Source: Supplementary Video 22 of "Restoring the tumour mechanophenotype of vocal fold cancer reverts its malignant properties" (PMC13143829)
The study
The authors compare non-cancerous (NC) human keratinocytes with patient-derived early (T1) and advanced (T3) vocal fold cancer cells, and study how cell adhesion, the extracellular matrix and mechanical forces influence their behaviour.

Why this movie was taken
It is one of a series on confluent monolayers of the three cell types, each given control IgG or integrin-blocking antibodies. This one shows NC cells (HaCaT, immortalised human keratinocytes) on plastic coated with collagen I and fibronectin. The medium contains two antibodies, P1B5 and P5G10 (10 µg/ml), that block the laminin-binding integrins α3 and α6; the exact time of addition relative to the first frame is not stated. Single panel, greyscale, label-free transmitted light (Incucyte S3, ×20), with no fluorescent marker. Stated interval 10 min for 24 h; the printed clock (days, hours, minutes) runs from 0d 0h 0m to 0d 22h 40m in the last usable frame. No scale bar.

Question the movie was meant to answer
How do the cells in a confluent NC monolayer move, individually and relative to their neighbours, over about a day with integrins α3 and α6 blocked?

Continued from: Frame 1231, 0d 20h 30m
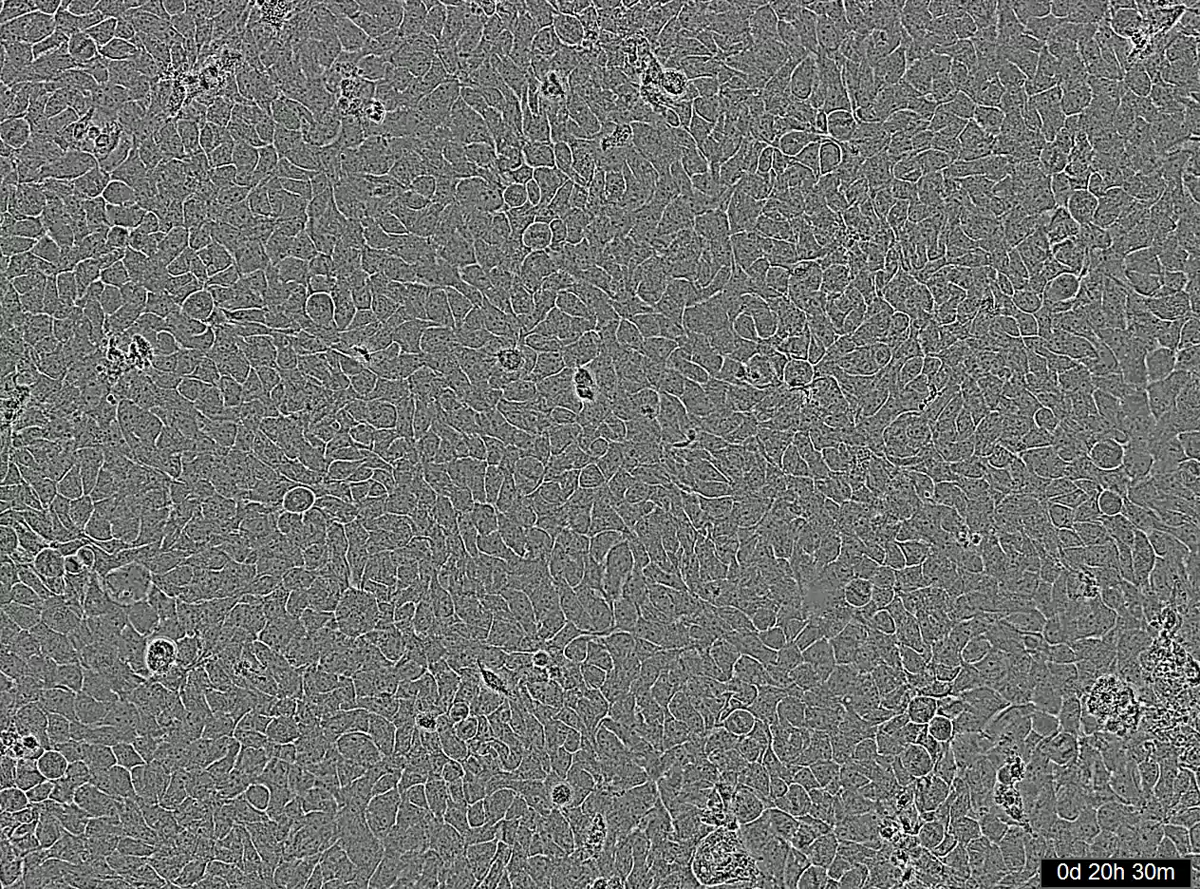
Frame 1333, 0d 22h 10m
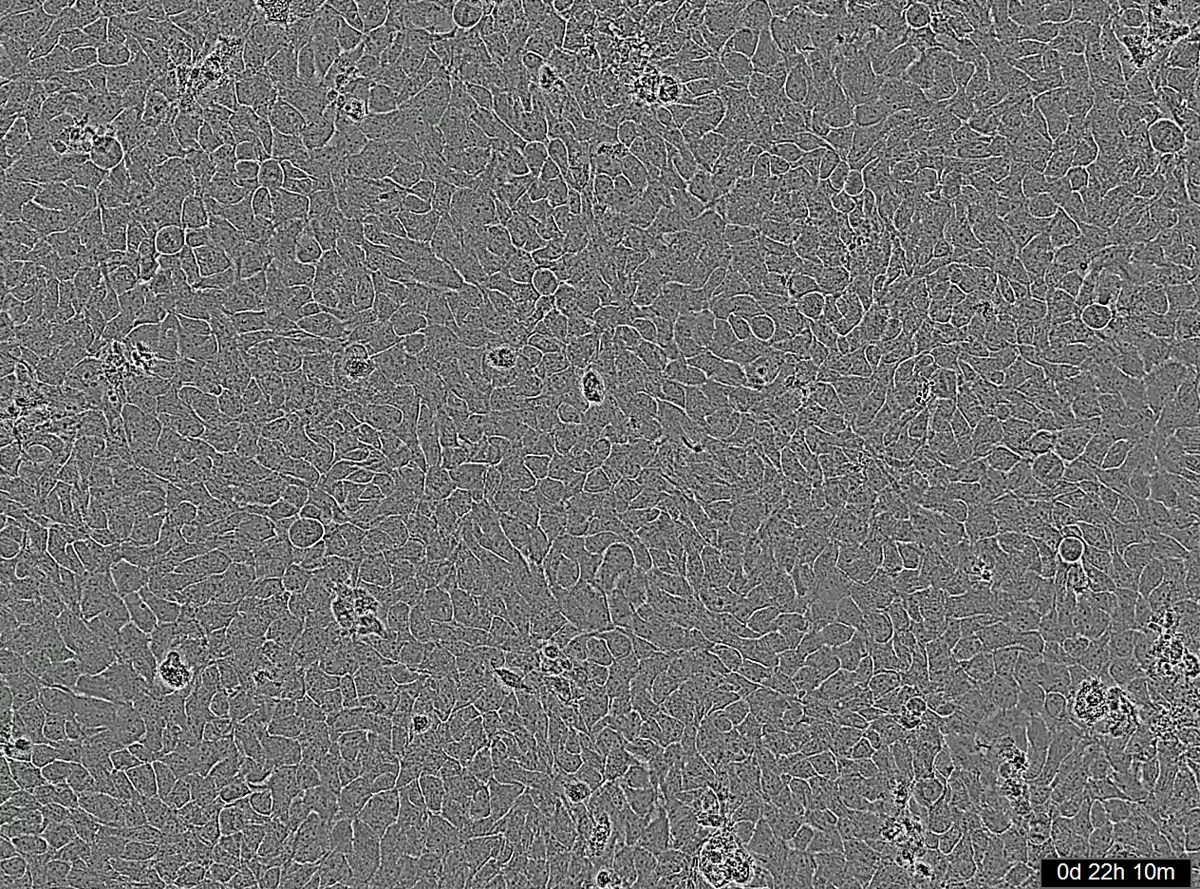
The keratinocytes keep dividing in a closed sheet, and rounding cells visibly tug on their surroundings. On the left, one is banded at 20h 40m, probably in metaphase, is a pair by 21h 0m and has flattened by 21h 20m. A second, near the dying sphere, sits at the centre of radiating strands at 21h 20m to 21h 30m and has blended in by 22h 10m. A similar star at upper centre yields two dark bodies by 21h 30m. The strands could be retraction fibres or neighbours stretched through surviving junctions; either fits local tension without rupture.

Below these on the left, a large granular cluster appears between 21h 0m and 21h 20m and tightens, probably an abrupt death, with no hole. Another body below centre fragments by 22h 10m. At lower right, a cell with radiating strands at 21h 20m is granular by 22h 10m; its fate is unclear.

Two clumps low in the centre move right and the lower-left dying body moves down and right, all by less than a cell diameter, while others hold place. If they track cells, rearrangement stays local.

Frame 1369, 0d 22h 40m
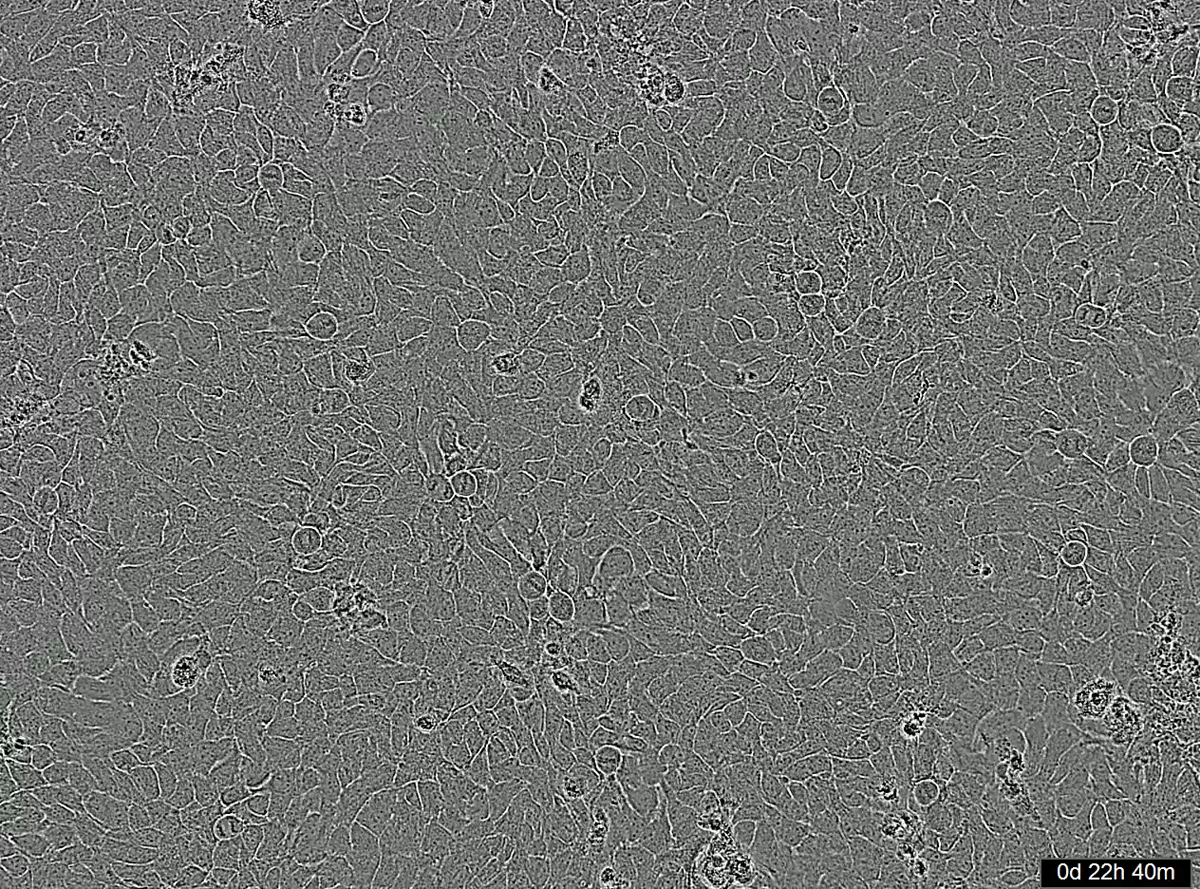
The keratinocytes end the usable recording still dividing in a closed sheet, with each rounding cell pulling on its neighbours. Near the right edge, one draws in beside a thin, flat area by 22h 30m and is round by 22h 40m, with strands radiating to its surroundings and no sharp-rimmed hole. Just above it, a cell round since 22h 10m shows two parallel dark bars at 22h 40m, probably separating anaphase chromosomes. Another star-shaped rounding cell appears left of centre by 22h 30m.

The granular cell at lower right condenses into a small dark body by 22h 30m, probably a death, with no gap around it.

Cells and clumps shift only slightly. Over the day the sheet has gone less than one cell diameter as a whole, nearly all of it in the first five hours, and has slowed to under half its early speed. The rest was local exchange around division and death. A matched control-IgG sheet streams about seven cell diameters, mostly in its first eleven hours, before slowing too. Losing the α3 and α6 grip is therefore a likely reason this sheet did not stream, although that rests on one field of each. Collagen and fibronectin receptors probably support the remaining cohesion.

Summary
HaCaT keratinocytes form a sheet held together by cell–cell junctions and anchored by integrins. With α3 and α6 targeted, collagen and fibronectin receptors probably carry most of the anchorage, though residual laminin binding is possible. The sheet is essentially confluent at 0h 0m and stays so to 22h 40m, while cells divide and die within it. Dividing cells round up, show a probable metaphase plate, split and usually flatten within about an hour (for example 6h 40m to 7h 10m), so daughters can still reattach. One cell stays round for about five hours before apparently dividing at 14h 20m to 14h 30m. Probable deaths appear as abrupt blebbing (5h 50m to 6h 0m), and granular remains accumulate without lasting holes, so neighbours presumably cover the vacated area. The clearest opening, beside a rounding cell at 17h 50m, has closed by 18h 20m. Late rounding cells pull on radiating strands (retraction fibres or stretched neighbours), suggesting that mechanical links survive mitosis; in other cells, mitotic integrins weaken matrix adhesion but strengthen adhesion to neighbours (PMC10104879).

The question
Cells move little and mainly locally. An early shared drift, up and to the left by about half a cell diameter (0h 0m to 2h 50m), weakens by 5h 30m and then vanishes, leaving a net whole-sheet shift of less than one cell diameter in the day. Hourly displacement falls from about a quarter to a tenth of a cell diameter. After about 12h, movement is correlated over only about two cell widths, so patches exchange independently; larger jumps of single clumps (18h 40m, 19h 30m) follow respreading nearby. The matched IgG sheet behaves differently: it streams coherently for about seven cell diameters, at up to about one diameter per hour, mostly before 11h 20m, then slows to nearly the same pace. The sheet with α3 alone blocked resembles this one, and α6 alone gives an intermediate speed with little net travel. Blocking the laminin receptors, α3 especially, therefore probably removes the stream, while the shared late slowing probably reflects crowding. Each condition is one field, starting density may differ, and patches rather than individual cells were followed.

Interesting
First, the blocked sheet stays cohesive yet does not stream, whereas the IgG sheet does. Laminin-332 laid down by the cells may provide the traction or the alignment for streaming: in primary keratinocytes, blocking α3 and α6 stops adhesion to laminin-332 but not its deposition (PMC3341393). I am confident of the contrast between these movies, less so of its cause. Replicate fields at matched density, nuclear tracking and traction maps with α3 or α6 blocked during an ongoing stream would separate traction from alignment.

Second, one cell remained round from about 9h 0m to 14h 10m while adjacent cells divided normally. This could reflect a spindle-checkpoint delay or poor anchorage, and the apparent division could instead be fragmentation. My confidence is moderate for the delay and low for its cause. H2B and tubulin reporters, scored in blocked and IgG sheets, would test it.

Third, dead remains accumulate and often stay in place for hours over a closed layer; the upper-left mass hardly moves from 14h 50m to 22h 40m. The IgG sheet accumulates at least as much, so the block is not needed for it. The remains may be extruded but tethered to the sheet, or poorly cleared. Caspase and membrane reporters with confocal side views, plus gentle washing, would show whether they lie above the sheet and remain attached.

